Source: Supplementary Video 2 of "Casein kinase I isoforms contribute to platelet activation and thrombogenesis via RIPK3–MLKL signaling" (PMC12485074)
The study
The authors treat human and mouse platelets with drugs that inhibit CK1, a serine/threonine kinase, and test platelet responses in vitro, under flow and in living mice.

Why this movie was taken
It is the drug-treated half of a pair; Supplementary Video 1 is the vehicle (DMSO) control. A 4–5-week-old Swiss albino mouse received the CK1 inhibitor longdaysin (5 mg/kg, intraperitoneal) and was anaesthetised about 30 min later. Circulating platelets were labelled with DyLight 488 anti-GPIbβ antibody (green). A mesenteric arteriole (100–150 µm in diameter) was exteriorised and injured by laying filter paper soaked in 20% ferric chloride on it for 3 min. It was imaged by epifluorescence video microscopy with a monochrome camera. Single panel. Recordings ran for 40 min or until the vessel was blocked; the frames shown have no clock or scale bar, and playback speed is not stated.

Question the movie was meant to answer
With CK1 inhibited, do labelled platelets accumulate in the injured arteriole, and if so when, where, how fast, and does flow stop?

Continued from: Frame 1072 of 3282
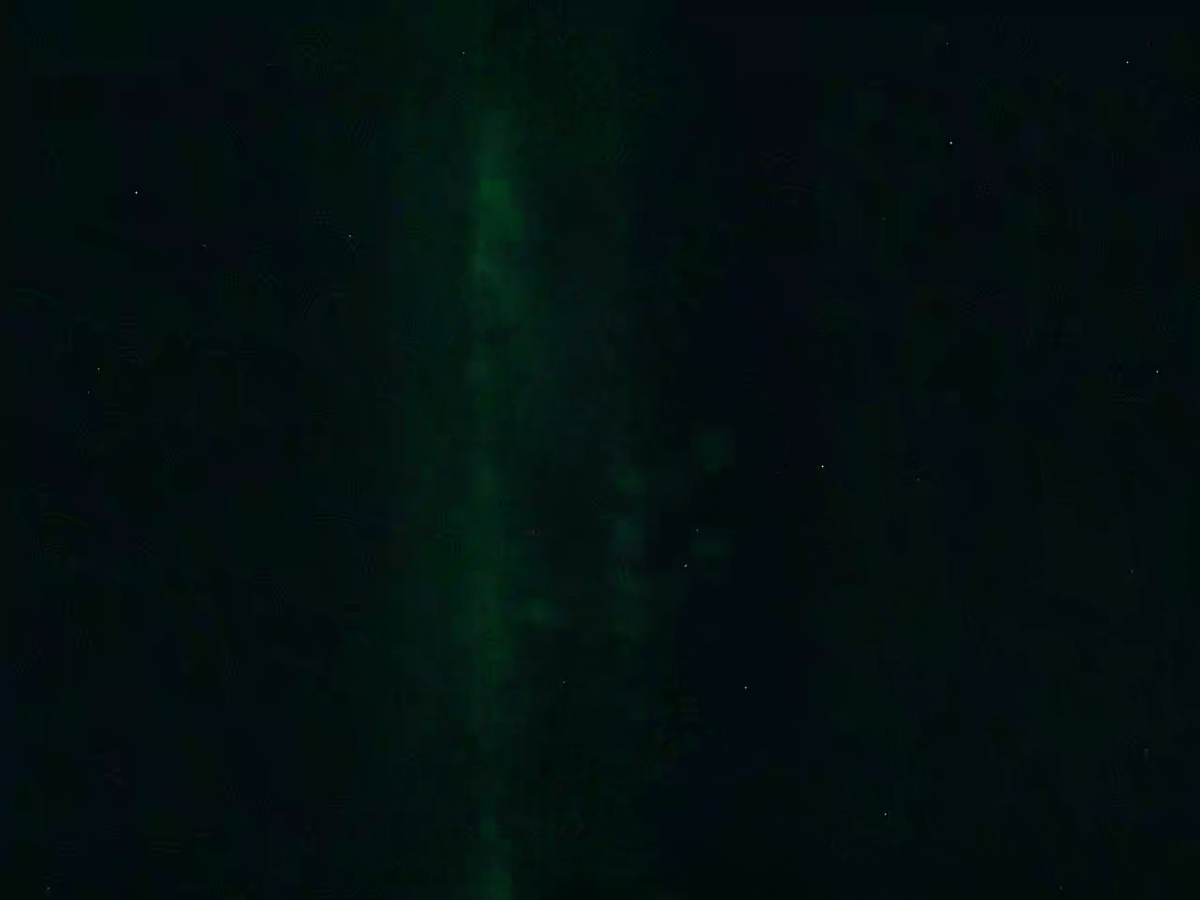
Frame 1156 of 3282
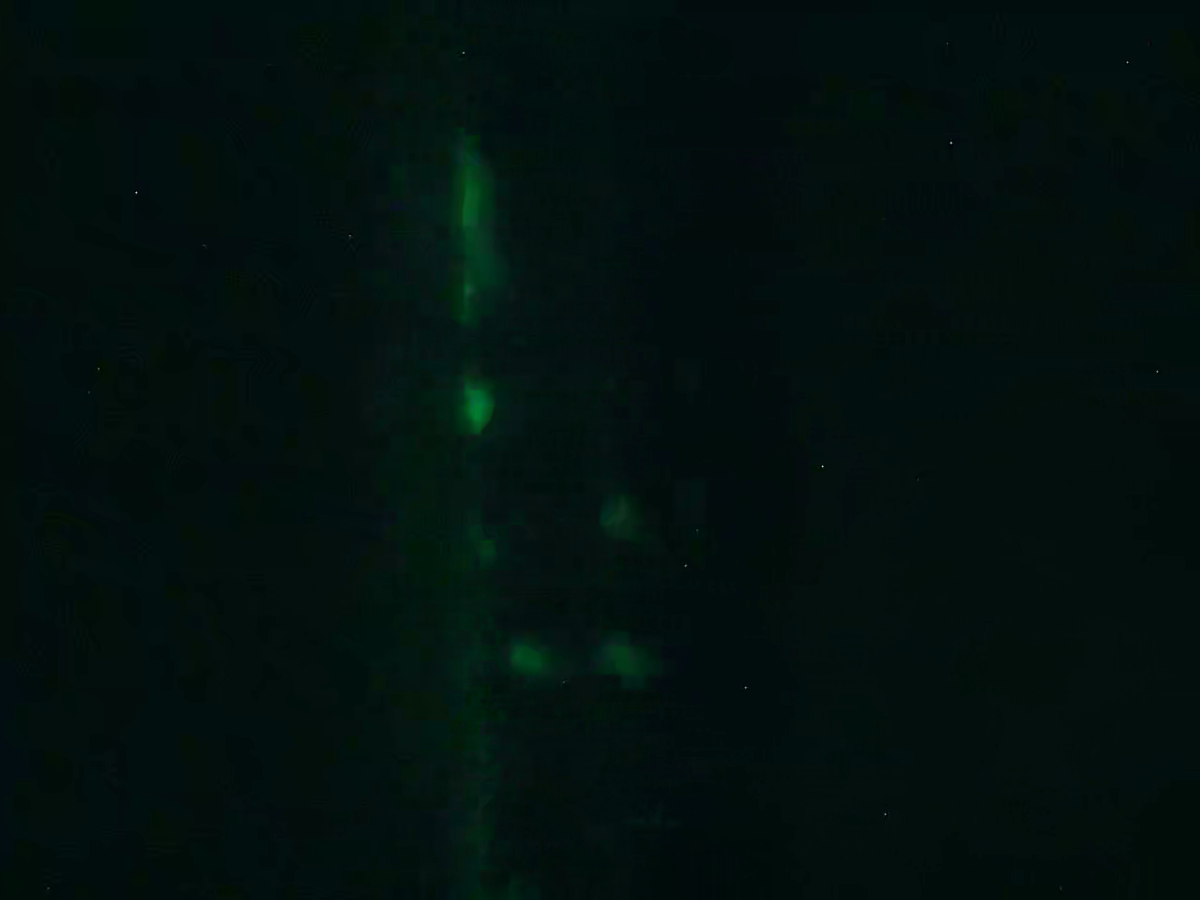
Platelets are consolidating into fewer, denser wall-attached aggregates, so local growth continues with CK1 inhibited. Several foci sharpen first as the tissue finishes its slide, moving a little farther the same way and then stopping, so that early gain is probably partly refocusing. Afterward, a small focus on the line away from the dark strip grows steadily into a compact mound with its base on the wall and its bulge toward the lumen, suggesting platelets adding to an anchored base. The aggregate above draws out into a narrow streak along the vessel, perhaps shaped by shear or packing.

Anti-GPIbβ signal also strengthens in the focus between the lines and in two on the opposite line, making genuine deposits there more likely. The small focus below the mound weakens meanwhile, and one at the dark strip's edge fades, so accumulation remains uneven.

The tissue then lurches along the vessel axis in both directions and nearly returns. The swing briefly brings a large, diffuse aggregate and foci beside the strip into view below, so the lowest aggregates that left view earlier had not embolized. Most deposits survive with their spacing intact, so they are firmly attached. Dark lumen still separates them, with no visible occlusion.

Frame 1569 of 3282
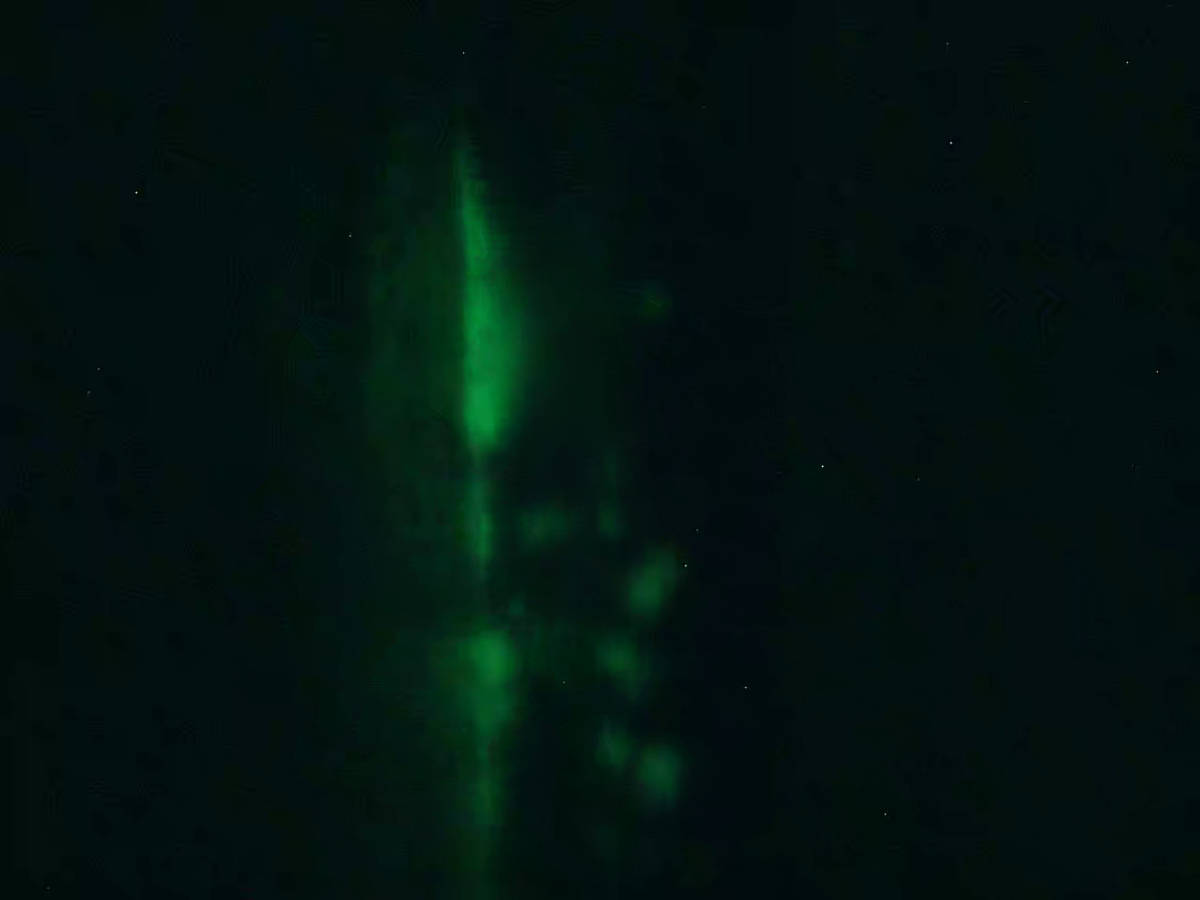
The platelets have built the largest thrombus so far, showing that CK1 inhibition at this dose does not block substantial aggregate growth. The compact mound enlarges and joins the streak above it into one wall-based mass. This mass then loses about half its signal, regains it while swelling roughly halfway across the apparent lumen, and narrows again, with its base and blunt lower end staying in place.

That cycle suggests an anchored core with a looser outer layer. During regrowth, clumps on its lumen side creep steadily away from the blunt end toward the tapered tip, about a tenth of the lumen width every 20 or so frames, while foci on the opposite line stay put. Shear is probably dragging loosely held platelets downstream, so blood likely still flows toward the tapered end. ADP, thromboxane A2 and αIIbβ3 would link new arrivals; no released fragment is visible.

Lower down, one aggregate brightens and then largely disappears, whereas another establishes itself in what had been the dark gap and persists. The gap was therefore not simply hidden by opaque tissue. On the opposite line, anti-GPIbβ foci multiply, so recruitment now involves both sides. Platelets still leave a dark passage through the lumen, with no visible occlusion.

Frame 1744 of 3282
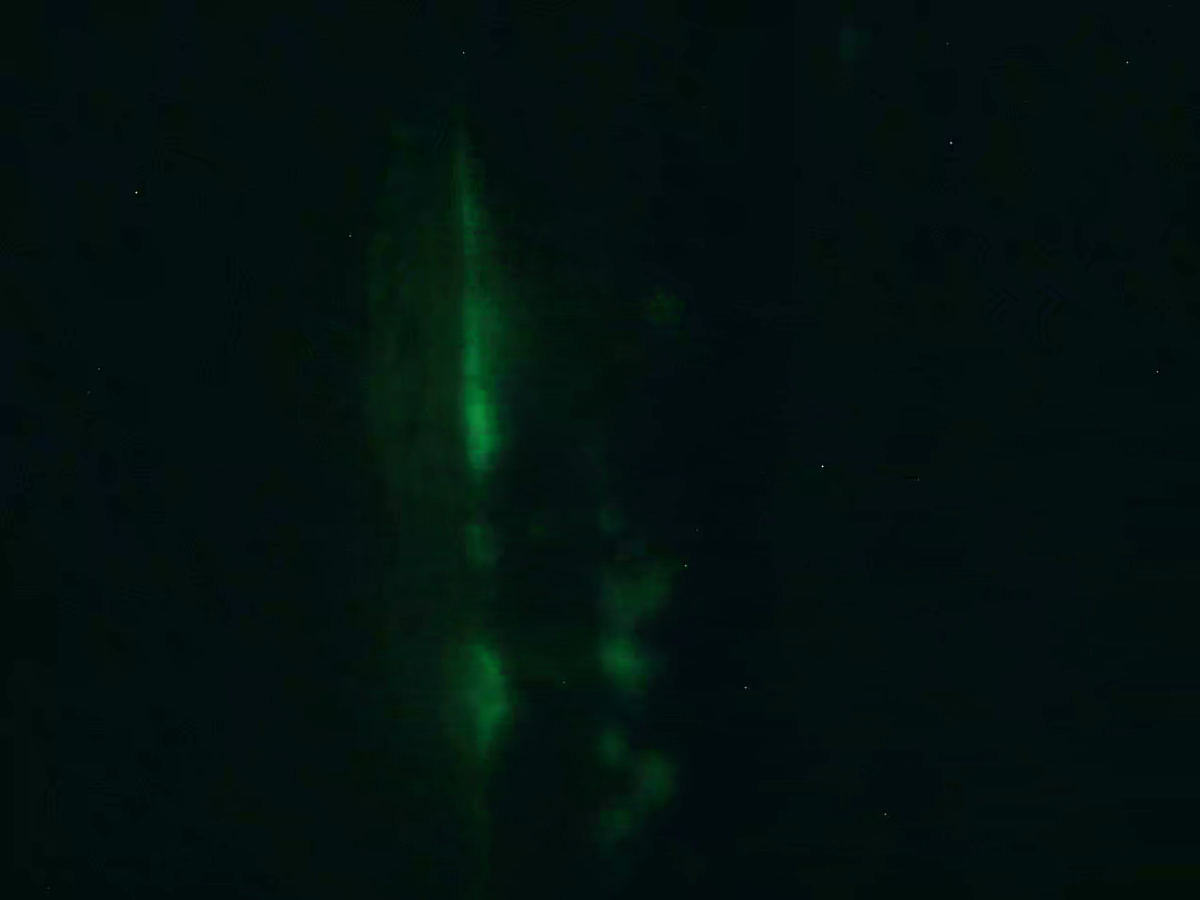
The large thrombus swells once more, then abruptly loses most of its lumen-side platelets, so its growth is not yet self-sustaining. It first pushes a blunt lobe into the lumen and broadens along its length. Within a short part of the interval that bulge collapses to a faint haze: about two-thirds of the lumen-side signal and half of the whole mass go, leaving a thin wall streak with its bright lower end in place. Packing should concentrate the anti-GPIbβ label, but the remnant dims too, so another swell-and-shrink cycle favours shedding over the contraction I allowed earlier. Outer platelets, probably weakly activated and held by reversible αIIbβ3 bonds, would yield to shear before a thrombin- and fibrin-stabilised core. In other work, non-occlusive thrombi in untreated vessels also grow fast, shrink and then stabilise [PMC13004377].

Signal also falls in the lower aggregate and mid-lumen foci, so defocus may contribute. Yet on the opposite line one focus spreads toward a brightening neighbour and a faint deposit appears lowest, suggesting local redistribution or recruitment. The lumen looks more open; whether longdaysin causes this instability needs the control.

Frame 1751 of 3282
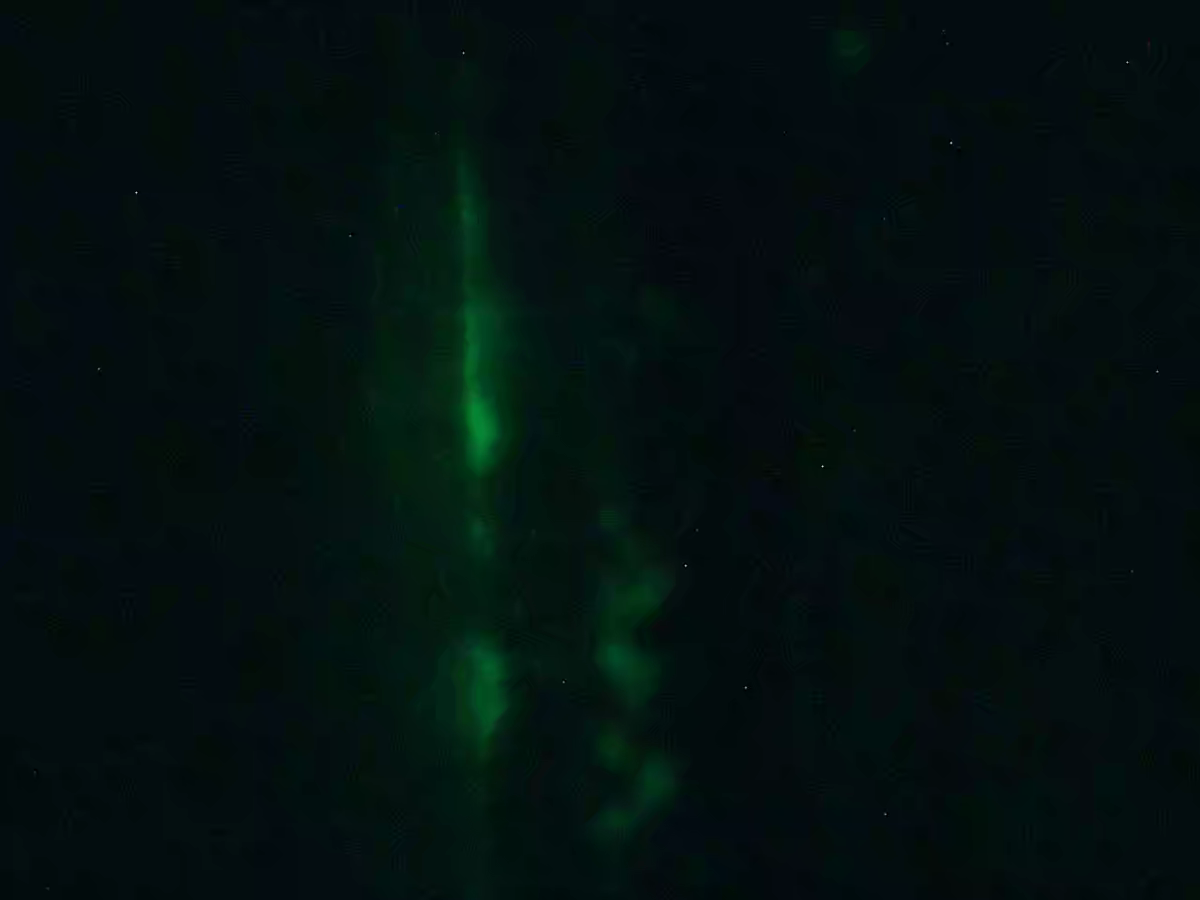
The platelets that survived the collapse are holding on, with no clear net gain or loss over these few frames. The thin wall streak keeps its bright lower end, the lower aggregate stays on the same line, and the foci on the opposite line keep their spacing. Because this anti-GPIbβ-labelled remnant resists immediate removal, it fits a firmly attached base left after looser platelets were lost, though so short a pause cannot show lasting stability or a fibrin-stabilised core.

The small deposit between the streak and the lower aggregate dims, as does an upper focus toward the dark strip, while a faint patch beyond the strip strengthens and the opposite foci look more continuous. Image texture changes at the same time, so I would not call these shedding or recruitment. The lumen between the two platelet-lined walls remains dark and unbridged, so there is still no visible occlusion with CK1 inhibited.

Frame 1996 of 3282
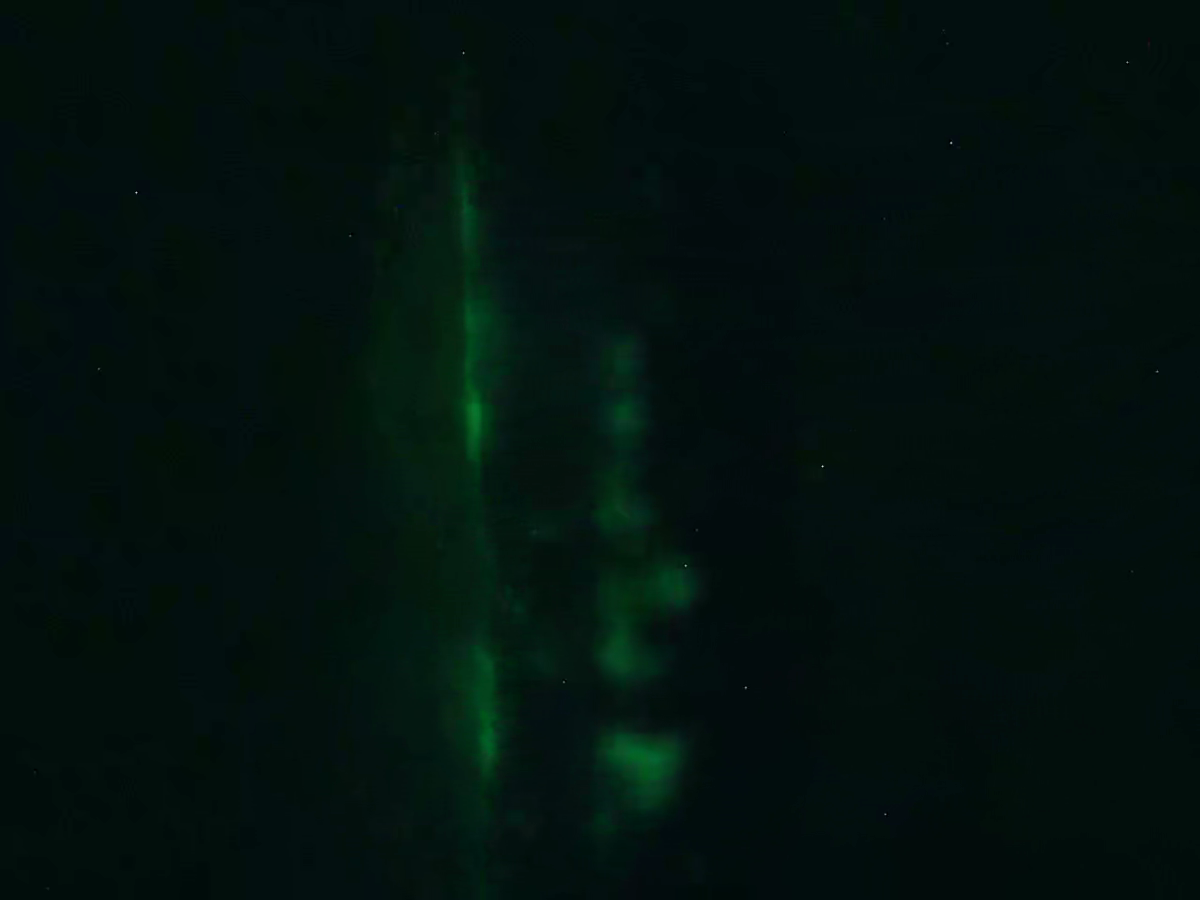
Platelet accumulation has shifted to the line beside the dark strip, while the remnant of the large thrombus has not regrown. Two low foci there merge into one broad, brighter aggregate, the pair above joins and extends a lobe, and new foci appear step by step farther up. The tissue stays nearly still, so recruitment is more likely than movement. Activated platelets are probably coalescing through αIIbβ3 bridges with longdaysin present.

On the other line, a deposit between the streak and lower aggregate brightens and then vanishes, and the aggregate itself swells briefly before narrowing, along with the streak's lower end. Shedding would fit; packing or focus could contribute.

The newer aggregates keep a straight edge toward the streak and bulge into the dark strip, which weakens my reading of them as the arteriole's opposite wall; they might line a neighbouring vessel, perhaps a venule, whose lower shear would favour retention. No bridging mass is visible.

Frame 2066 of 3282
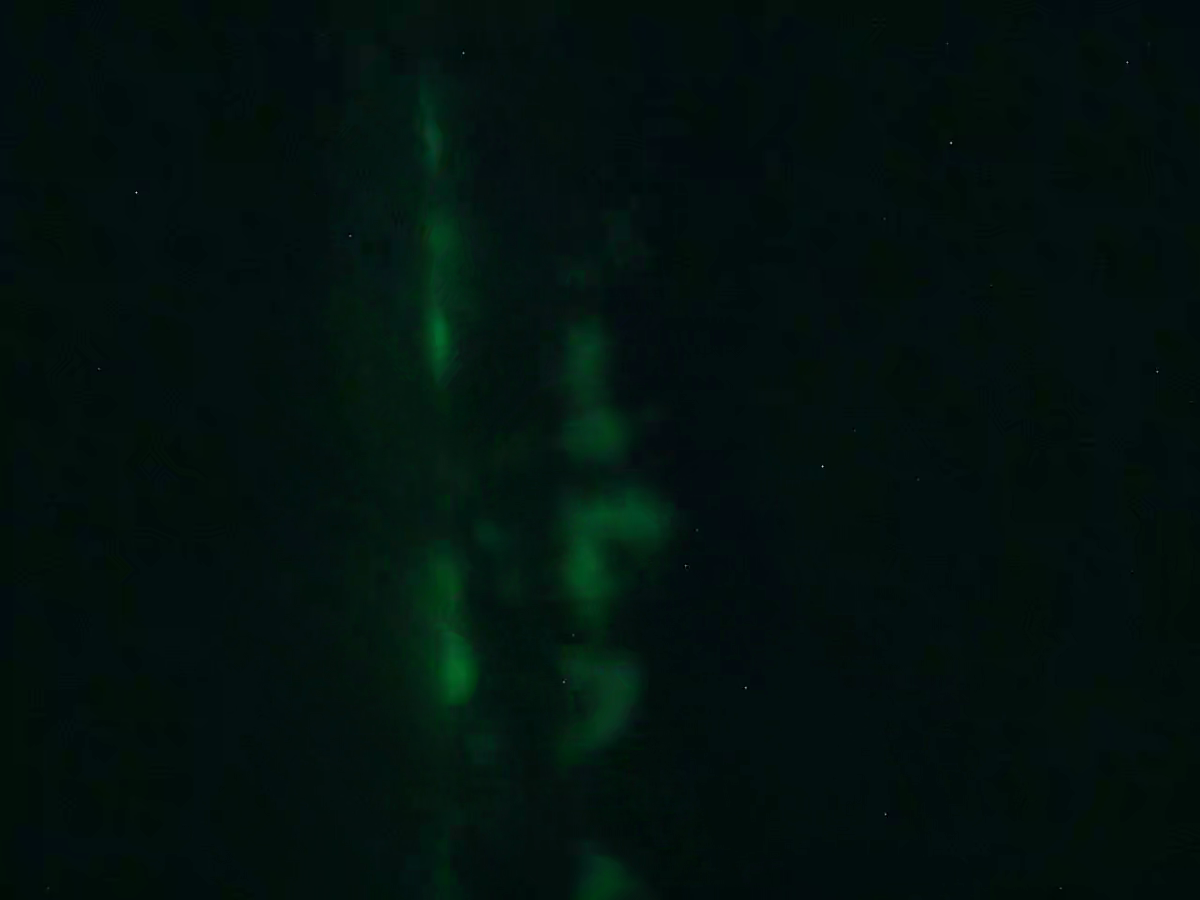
The aggregates survive another strong tissue movement, so platelet anchorage remains firm with CK1 inhibited, while their outer parts keep remodelling. Before the movement, the lowest visible aggregate beside the dark strip extends along the vessel and the uppermost focus of that row fades, with a faint patch appearing beyond it. The tissue then lurches along its axis and only partly returns, with most foci keeping their relative order and spacing.

Afterward, that lowest aggregate is a dimmer crescent, which could reflect shedding of poorly retained platelets or tilt and defocus from the movement. The lower aggregate opposite looks more compact, with a blunt lumen-side bulge, possibly from packing or recruitment.

The lurch also briefly exposes further deposits lower along the dark-strip row, one of which stays at the edge of view. These probably formed earlier out of sight, so platelet cover extends beyond the field and I have been underestimating it. No visible mass bridges the lumen.

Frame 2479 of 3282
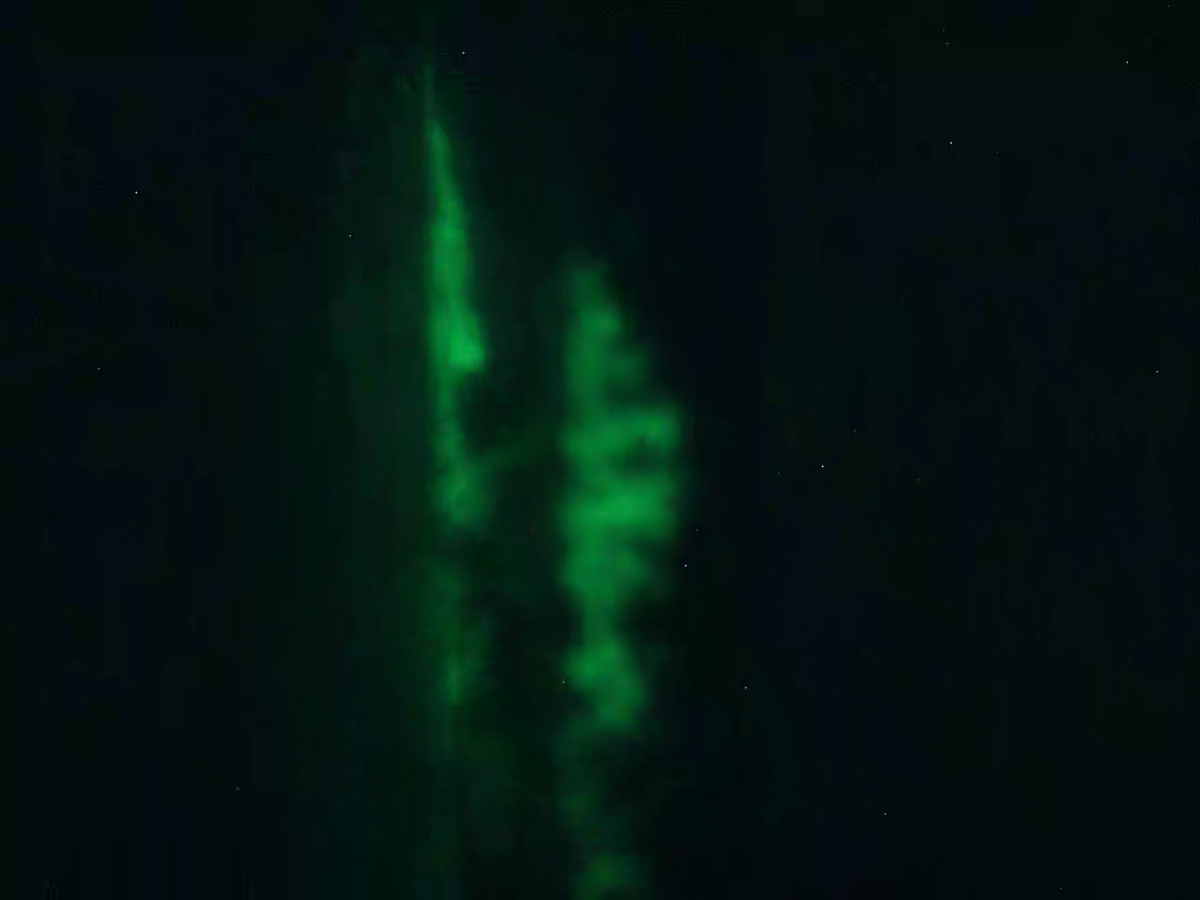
Platelets are now retained fast enough beside the dark strip for separate aggregates to fuse into one long mass, the most sustained growth so far with CK1 inhibited. Its anti-GPIbβ signal rises steadily, more than threefold, filling the gaps; ridges then extend into the strip while the opposite edge stays straight. This supports deposition in a neighbouring, perhaps lower-shear vessel, though its identity remains unproven.

Along the streak's line, platelets still turn over. A deposit forms between the streak and the lower aggregate, about where an earlier one vanished, so that patch of wall probably stays reactive. It pushes a lobe across the lumen, then shrinks, leaving a faint oblique strand that nearly reaches the other row, perhaps stretched platelets or a small connecting vessel. Above it, clumps again creep along the wall toward the tapered end while the dark-strip row stays put. Shear is probably still dragging platelets downstream, so flow had likely not stopped here.

Late on, the upper streak thickens quickly into a dense, tapered thrombus with a blunt lower end, while the lower aggregate hardly changes, so general brightening cannot explain it. Longdaysin thus has not prevented repeated regrowth. Dark lumen persists beside the mass, without clear occlusion.

